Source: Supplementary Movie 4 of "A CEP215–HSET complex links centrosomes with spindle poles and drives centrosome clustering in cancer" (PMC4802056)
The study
The authors edit genes in the chicken B cell line DT40 and ask what CEP215 and HSET, a minus end-directed kinesin, do at centrosomes and mitotic spindle poles.

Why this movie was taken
It belongs to a live-imaging set following mitosis in wild-type and mutant DT40 cells. This cell is CEP215ΔHBR: both CEP215 alleles lack an internal segment (aa 468–665) containing the HSET-binding region (HBR). No drug is mentioned. The cell expresses GFP-EB3 (shown in grey), which labels microtubules, chiefly their growing plus ends; DNA and cell outline are not separately marked. Single panel, spinning-disc confocal, z-steps of 1.5 µm, cells on concanavalin A-coated glass at 40 °C. One frame every 5 min; 14 frames; the red clock (h:min:s) runs from 0 to 1 h 05 min. No scale bar. Whether frames are projections is not stated.

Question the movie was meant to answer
How do the centrosomes and spindle behave through mitosis in this mutant, where do the centrosomes lie relative to the spindle poles, and how are they distributed at division?

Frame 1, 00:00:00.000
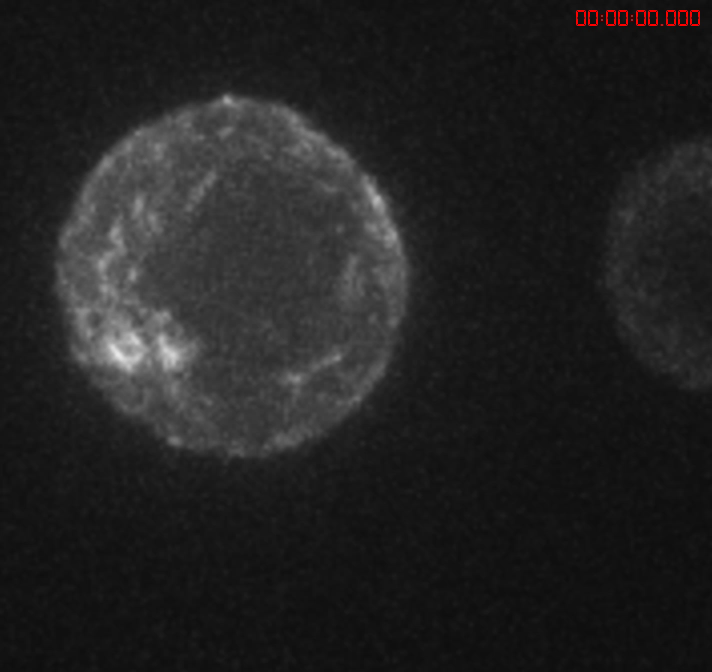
This chicken B cell is preparing to build a mitotic spindle, and its two microtubule-organising centres still lie side by side. Each centrosome is a centriole pair in pericentriolar material that nucleates microtubules, with minus ends held near it and plus ends growing outward, where GFP-EB3 binds. In mitosis the two centrosomes normally separate and sit at opposite spindle poles, while minus end-directed motors such as HSET and dynein help gather microtubule minus ends into those poles. CEP215 resides in the pericentriolar material. Without its HSET-binding segment, this cell tests whether that link is needed to keep centrosomes attached to the poles and give one to each daughter.

The cell is probably in late G2 or prophase. Two adjacent EB3-rich foci, most likely the duplicated centrosomes with dense young microtubules around them, sit between the nucleus and the cortex. The large dim area beside them is probably the nucleus, and because microtubules skirt it rather than cross it, its envelope is likely still intact, though DNA is unmarked. A few microtubules or bundles run along its far side and EB3 also lines the cortex, so part of the interphase array persists. No spindle has formed, so centrosome attachment cannot be judged yet.

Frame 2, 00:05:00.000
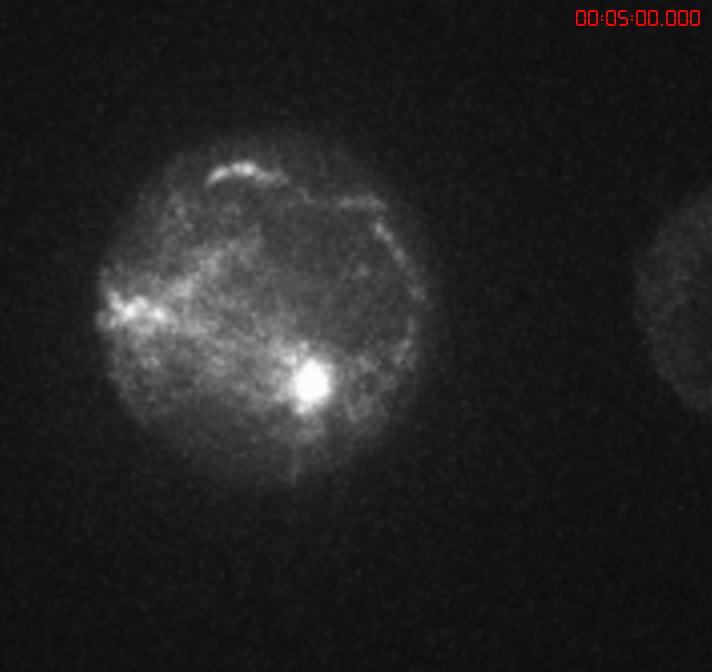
The two centrosomes have probably separated, taking the cell through prophase towards prometaphase. The foci that lay side by side are now about half a cell diameter apart, one against the cortex and the other deeper, with hazy microtubules between them. In other vertebrate cells kinesin-5 drives this by sliding antiparallel microtubules apart, helped by dynein; losing the CEP215–HSET link has not visibly prevented it here.

The deeper focus is now compact and intensely EB3-rich, as expected when a maturing centrosome recruits more pericentriolar material and nucleates many short, dynamic microtubules. Its partner is weaker and more spread out, which may be a real difference or a matter of focal depth. Cortical EB3 has faded as the interphase array is dismantled, yet curved bundles still outline the far side of the probable nucleus. A fibrous band from the cortical focus reaches over or into that region, so envelope breakdown may be starting. With no bipolar spindle yet, centrosome attachment remains untested.

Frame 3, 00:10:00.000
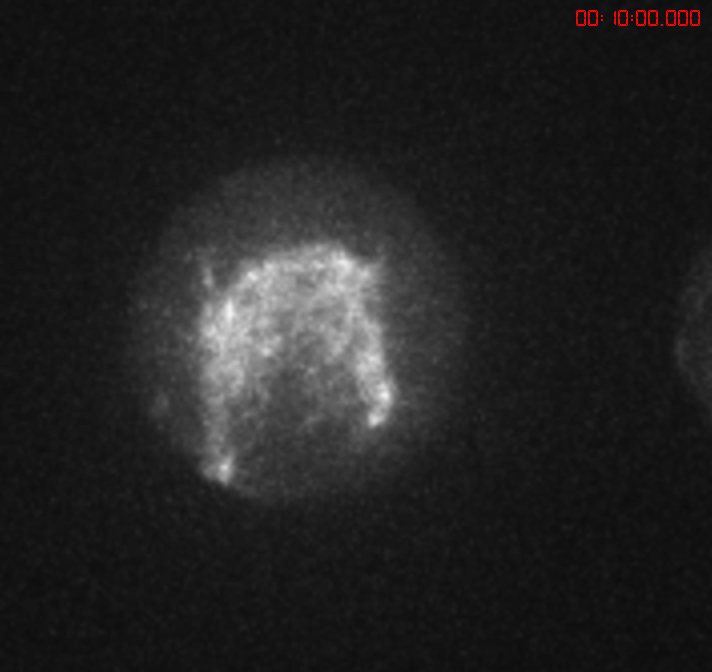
The cell has probably entered prometaphase, with nuclear envelope breakdown letting microtubules into the former nuclear space. In five minutes the separate foci and perinuclear bundles have given way to one dense, EB3-rich array bent into an arch, with growing microtubules throughout it. The dimmer hollow may hold chromosomes, but DNA is unmarked.

The array has two legs, each ending in a small bright tip, one at the cortex and the other deeper. These tips may be the centrosomes, with a bent early spindle between them. Alternatively, the arch's shoulders, where short fibres project outward, are forming poles and one or both centrosomes already lie away from them. The second reading would fit weakened centrosome anchoring in this mutant, but one frame cannot decide it.

Neither tip matches the earlier intense focus, so that centrosome cannot be traced confidently; it may have moved, left the focal plane or lost EB3 signal. Microtubule assembly itself is clearly robust without the HSET-binding segment.

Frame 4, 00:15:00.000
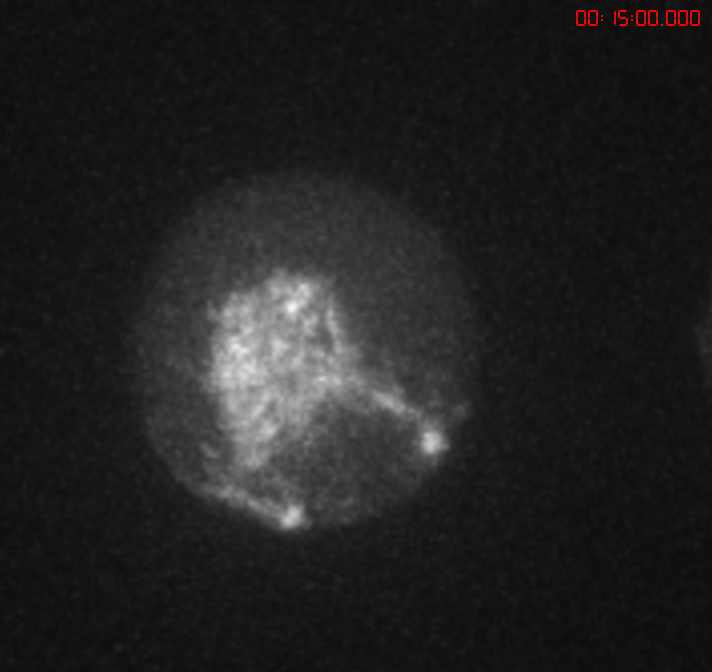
The centrosomes are coming away from the spindle while the spindle goes on assembling without them. In five minutes the arch has contracted into one dense, EB3-rich body, and its two bright tips now stand out as compact foci near the cortex, almost certainly the centrosomes. This favours the earlier reading that they already lay away from the forming poles.

One centrosome remains tethered by a thin microtubule bundle that joins the spindle's flank rather than an obvious pole. The other trails a bundle along the cortex, with only faint fibres bridging to the spindle's tapered end. Both lie on the same side of the spindle, about 0.4 cell diameters apart.

Probably, without CEP215-bound HSET, centrosomal microtubules are poorly cross-linked to spindle minus ends, so cortical dynein pulling on astral microtubules, or spindle contraction itself, can part them. EB3 throughout the body suggests continuing microtubule growth there, perhaps through chromatin- and augmin-dependent nucleation. Both foci still carry strong EB3, so attachment seems to have failed rather than nucleation.

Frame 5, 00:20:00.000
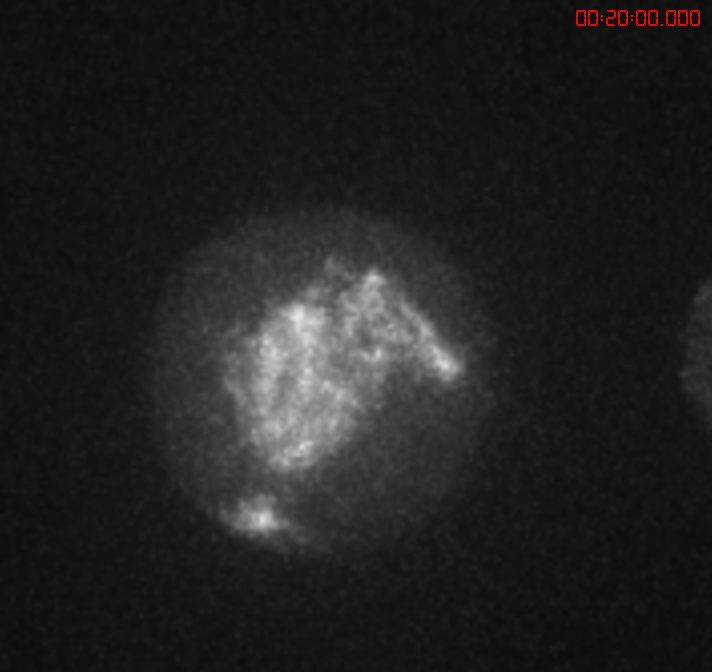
One centrosome has now lost visible connection to the spindle, while the other stays attached through a thicker microtubule bundle. The first lies at the cortex beyond the spindle's blunt end, across a gap with no clear fibres. Its one-sided bundle has become a compact aster of short EB3-rich fibres, so it still nucleates microtubules but does not focus the nearby pole. A link outside the focal plane could be missed.

The tethered centrosome has moved along the cortex. Its bundle now runs down from the spindle's far, pointed end, so the connection is probably lateral or near that pole, with the centrosome folded back beside the spindle.

The centrosomes are now about 0.65 cell diameters apart, up from about 0.4, having moved in opposite directions around the cell, so rolling of the whole cell within this view does not explain it and separation and detachment are proceeding together. Cortical dynein pulling on astral microtubules could do both where the pole link is weak. The spindle has become longer and more fibrous, suggesting late prometaphase; dim gaps within it may be chromosomes.

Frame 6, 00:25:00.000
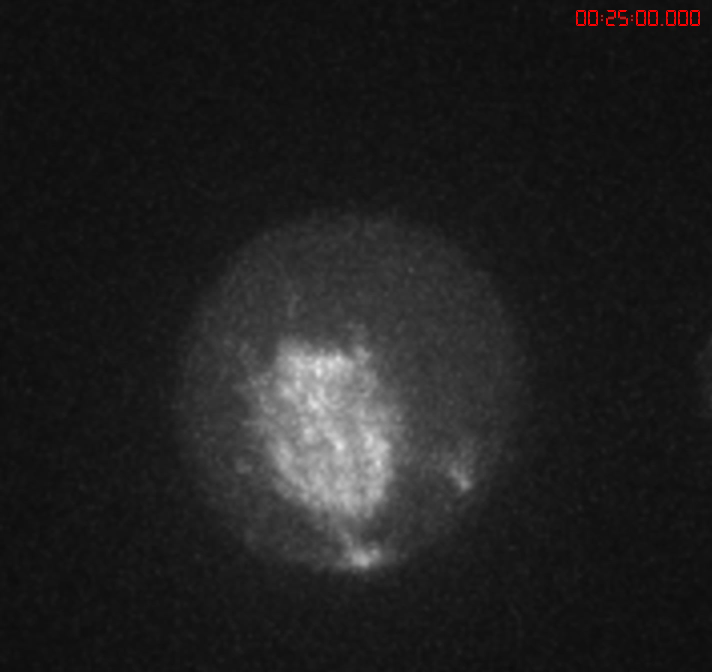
The spindle has consolidated into a dense barrel while the second centrosome has lost its thick microtubule tether. That centrosome now lies near the cortex, off the spindle's flank, with only faint fibres around it. Its weaker EB3 signal may mean fewer growing microtubules, or that it has left focus.

The first centrosome sits at the cortex beyond the barrel's nearer end, now with a thin strand towards it. The link may have re-formed, or it was out of focus before, so this centrosome's detachment is less complete than it appeared at 20 min.

The centrosomes have moved back to roughly a third of a cell diameter apart, so detachment does not depend on steadily increasing separation, though cell tilt could shorten the apparent distance. Probably they drift along the cortex, no longer constrained by firm pole attachment.

The barrel's ends are broad and its far end has no visible centrosome, so acentrosomal microtubule assembly and motor-driven bundling probably sustain it. It may be near metaphase, but chromosome alignment cannot be seen.

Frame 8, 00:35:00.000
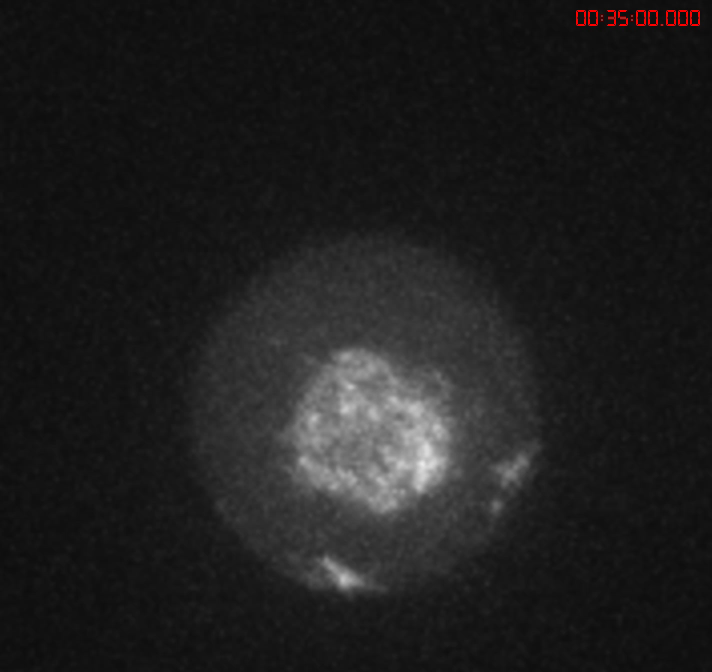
Both centrosomes now appear free of the spindle, but they came free after moving partly with it. In the first half of the interval, one spindle end and the centrosome just beyond it turned together by about 30° around the cell, joined by faint fibres. The other centrosome moved only about 6°, which left the two within 0.2 cell diameters of each other beyond the same end. Simple in-plane rolling of the whole cell would have carried all three together, so the weak tether probably still coupled that centrosome to the spindle, although an oblique roll could contribute.

In the second half the tethered centrosome moved back along the cortex by more than 40°, and the pair are now about half a cell diameter apart. The gap to this centrosome contains no more EB3 than the surrounding cytoplasm, and the other also lacks a clear link, although links outside the focal plane could be missed. Each keeps a small EB3-rich aster along the cortex, so nucleation persists. Cortical dynein pulling on these microtubules could account for the movement once the tether gives way.

The spindle now looks rounder, with a slightly dimmer centre. A tilt towards an end-on view is the likeliest reason, though shortening is possible. Its dense EB3 signal shows continued microtubule growth without attached centrosomes. No anaphase separation is evident.

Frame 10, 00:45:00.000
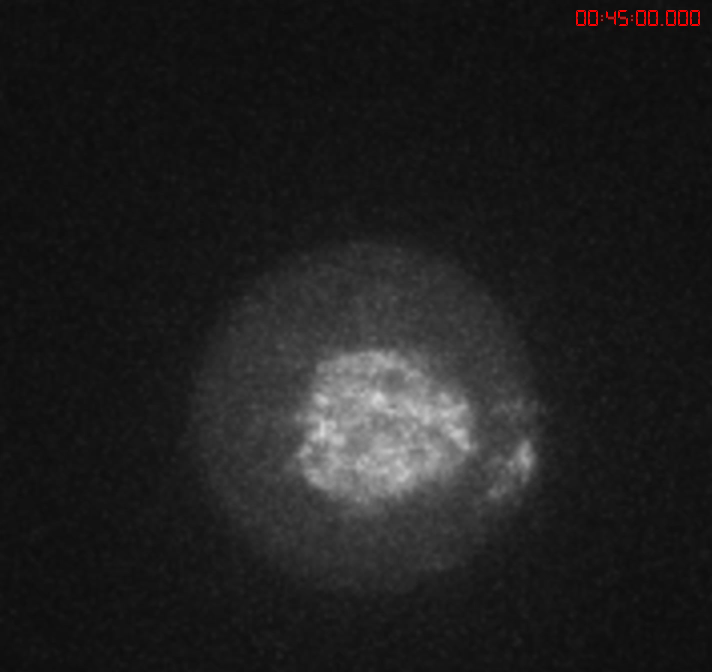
The spindle persists without dividing, while at least one centrosome repeatedly gains and loses its microtubule link to it. Midway through the interval a thick EB3-rich bundle joined a centrosome to the spindle's edge, so the freedom seen at 35 min was only momentary, unless out-of-focus links were missed. By 45 min that bundle is gone: a centrosome lies at the cortex, across a gap of about one-eighth of a cell diameter, with a loose fan of fibres reaching back towards the spindle. Microtubules can probably still capture the spindle here, but without CEP215-bound HSET the connection may not hold against cortical pulling.

Only one centrosomal aster can be told apart. The bundle's tip at 40 min held two small spots almost touching, so the second centrosome may have come to lie beside its partner, or it has left focus. Which one remains visible is uncertain.

The spindle briefly became ragged, with fibres projecting around its edge, then compacted again. Remodelling or rotation could explain this. The cell stays round about 35 min after a dense spindle array first appeared, with no visible anaphase. A wild-type cell in the same study was already elongating in anaphase within about 15 min of its first visible spindle. Mitosis is therefore probably delayed, perhaps because unstable poles slow chromosome attachment, although alignment cannot be assessed and these are single cells.

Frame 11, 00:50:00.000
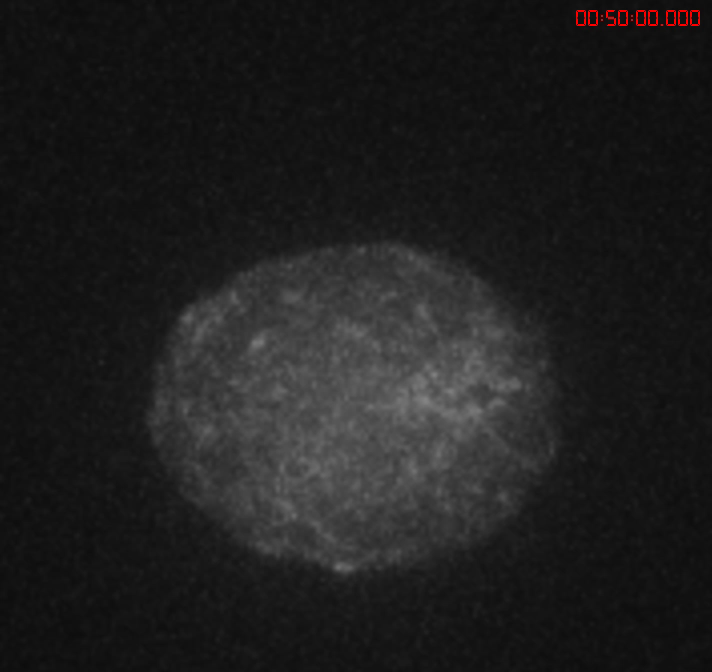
The compact spindle has been dismantled or dispersed within five minutes, and the cell is probably in anaphase. Its dense EB3 body is gone. Short EB3-rich fibres now lie throughout the cytoplasm and along the cortex, and the round cell has become about a fifth longer than wide. The whole-cell EB3 signal changed by only about 6%, so EB3 was redistributed rather than lost from view. Falling Cdk1 activity at anaphase onset would fit, since it loosens spindle microtubules, promotes growth towards the cortex and allows elongation. Wild-type and other mutant cells in the same study show the same dispersal before they divide.

No separating spindle halves or furrow can be seen, so chromosome segregation is an inference; exit without proper segregation remains possible.

The wild-type cell, and a mutant cell whose centrosomes stayed at its poles, elongate with a bright EB3 focus at each end. Neither end of this cell has one, as expected if the centrosomes do not mark its division axis. The densest remaining array, a loose patch with fibres reaching the cortex, lies on the side where the centrosome sat. It may be a centrosomal aster or spindle remnant, but neither centrosome can be identified, so their allocation to daughters remains open.

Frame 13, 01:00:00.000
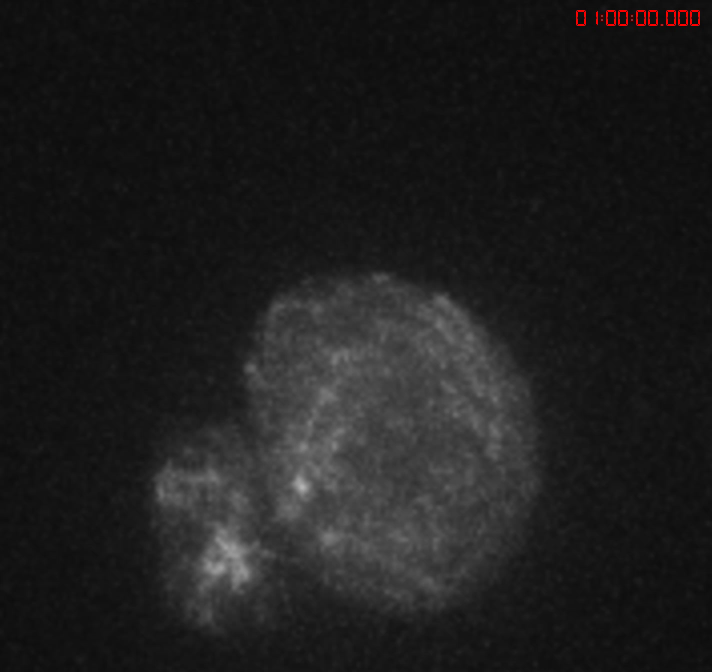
The cell is leaving mitosis and cleaving unequally, supporting the anaphase inferred at 50 min, although chromosome separation itself was not seen. Within five minutes a furrow had pinched the cell into two lobes, deeper on one side, with EB3-rich fibres crossing the broad neck. The larger lobe then had about twice the area and twice the EB3 signal of the smaller. By 60 min the visible ratio is nearly four to one, but the lobes have shifted, so part of the smaller may now lie above or below the larger. A dim cleft separates them, yet signal does not fall to background across it, so cleavage cannot be called complete.

Furrow position normally follows midzone and astral signals to RhoA, so an off-centre spindle or misplaced asters could have shifted it here; uneven cortical contraction is another possibility.

Centrosome allocation is unclear. At 55 min each lobe held EB3-rich patches of similar strength, including a bar on the far side of the larger lobe. By 60 min the smaller holds a dense, radiating array, probably centrosomal, and a weaker bar-like patch. The larger has a compact focus near the cleft, beside a dim oval that may be a re-forming nucleus. Another mutant cell in this study carries EB3-rich microtubules beside the cleft in both daughters, with its centrosomes at their far ends, so this focus may be midzone-derived rather than the other centrosome. One centrosome each is possible, but so are both in the smaller lobe.

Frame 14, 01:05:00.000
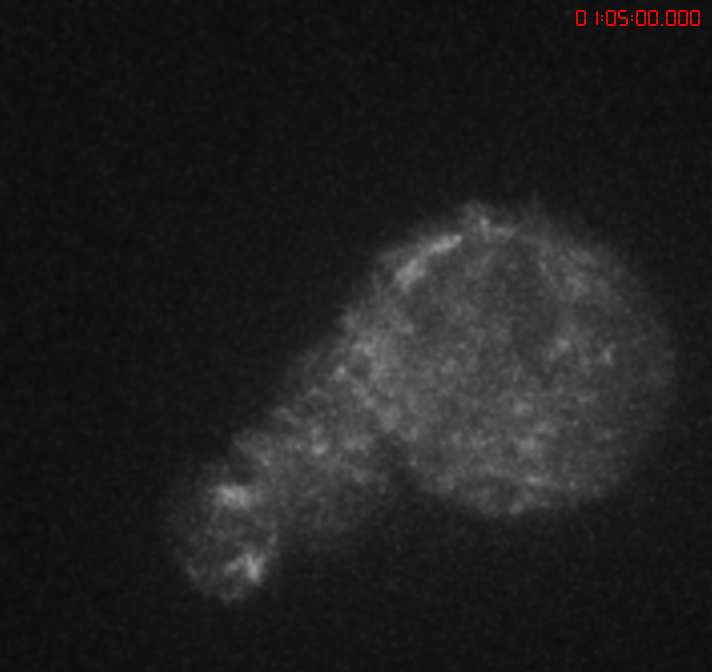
The smaller daughter now appears to hold both centrosomes, which would be unequal inheritance if division completes. Its outer end contains two EB3-rich foci with short radiating fibres, about a quarter of the larger lobe's diameter apart. They probably correspond to the radiating array and the bar-like patch already there at 60 min, which makes the cleft focus in the larger lobe a weaker centrosome candidate. The larger lobe now shows scattered patches and one cortical bundle, without a clear aster. That bundle is nearly as EB3-rich as the two foci, however, so a centrosome within it, or outside the focal plane, cannot be excluded.

Centrosomes that lay on one side of the spindle and came close together could readily enter the same daughter, the expected cost of weak pole anchoring.

The larger lobe has moved away by about 0.4 of its diameter, exposing a broad, EB3-rich region between it and the outer end. This region and the end together make up about half the larger lobe's area, the same proportion as the smaller lobe at 55 min. The region is therefore probably the rest of the smaller daughter, which lay partly over or under its sister at 60 min. Furrow regression with cytoplasm refilling the cleft is the alternative. Separation is unproven, and DNA distribution remains unknown.

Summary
Centrosomes nucleate microtubules, and minus end-directed motors normally hold them at focused spindle poles. In this mutant, the two adjacent EB3-rich foci, most likely centrosomes (0 min), had probably separated by 5 min, and a dense microtubule array formed by 10 min, probably after nuclear envelope breakdown. By 15 min the centrosomes stood clear of the spindle body near the cortex, joined to it by one thin bundle and a few faint fibres. By 25 min the spindle was a compact barrel with broad ends, probably sustained by microtubules made away from centrosomes. Until 45 min at least one centrosome kept nucleating while moving along the cortex, and links to the spindle came and went. The compact spindle had dispersed by 50 min, as it does at anaphase in other cells of the study. An unequal furrow followed by 55 min, leaving one lobe about twice the area of the other. At 65 min two EB3-rich foci, probably both centrosomes, lay in the outer end of the smaller daughter. Chromosome segregation and completed division were not seen.

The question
The movie answers this partly. It shows fairly clearly that the spindle assembles and persists while centrosomes lie away from its poles: both were displaced on the same side at 15 min, and by 25 min one lay off the flank and the other beyond the nearer end, linked by a thin strand. Attachment was unstable rather than absent, since a thick bundle reappeared at 40 min. Distribution is less certain. The last frame suggests both centrosomes in the smaller daughter, but they were not traced through 50 min, both lobes held EB3-rich patches at 55 min, there is no centriole marker, and separation is unproven. The study's wild-type movie keeps a focus at each spindle end and one at each end of the elongating cell, and two other mutant cells also show detachment. This supports a link to the deletion, though single cells without rescue do not prove it. In human cancer cells HSET carries CDK5RAP2 (CEP215) towards microtubule minus ends and concentrates centrosomes at poles (PMC13159102), which fits weakened anchoring here.

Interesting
First, the lobes are unequal, and the smaller appears to hold both centrosomes. Clustered asters or an off-centre spindle may misplace the furrow. The near fourfold difference at 60 min was probably exaggerated by overlap, because the ratio was about two to one at 55 min and again at 65 min if the region between the lobes belongs to the smaller. Confidence is moderate for the asymmetry and low for the cause. Imaging centrin, DNA and RhoA activity in full volumes, with centrosome ablation, would test it.

Second, a weak tether seems to carry force. Between 25 and 30 min one spindle end and its linked centrosome turned together by about 30° while the other centrosome moved about 6°; the linked one then travelled back after losing contact. Cortical dynein may compete with weak microtubule capture. Confidence is moderate for the movement and low for the mechanism. Faster 3D imaging with acute dynein inhibition would test it; if dynein pulls, inhibition should reduce cortical travel and detachment.

Third, this cell took about 40 min from its first dense spindle array to spindle dispersal, against about 15 min from first visible spindle to anaphase in the wild-type cell. Unstable poles may delay chromosome attachment and keep the spindle checkpoint active. Confidence is moderate for the delay in this cell and low for the cause. Timing many cells with a DNA marker, with and without checkpoint inhibition, would test it.

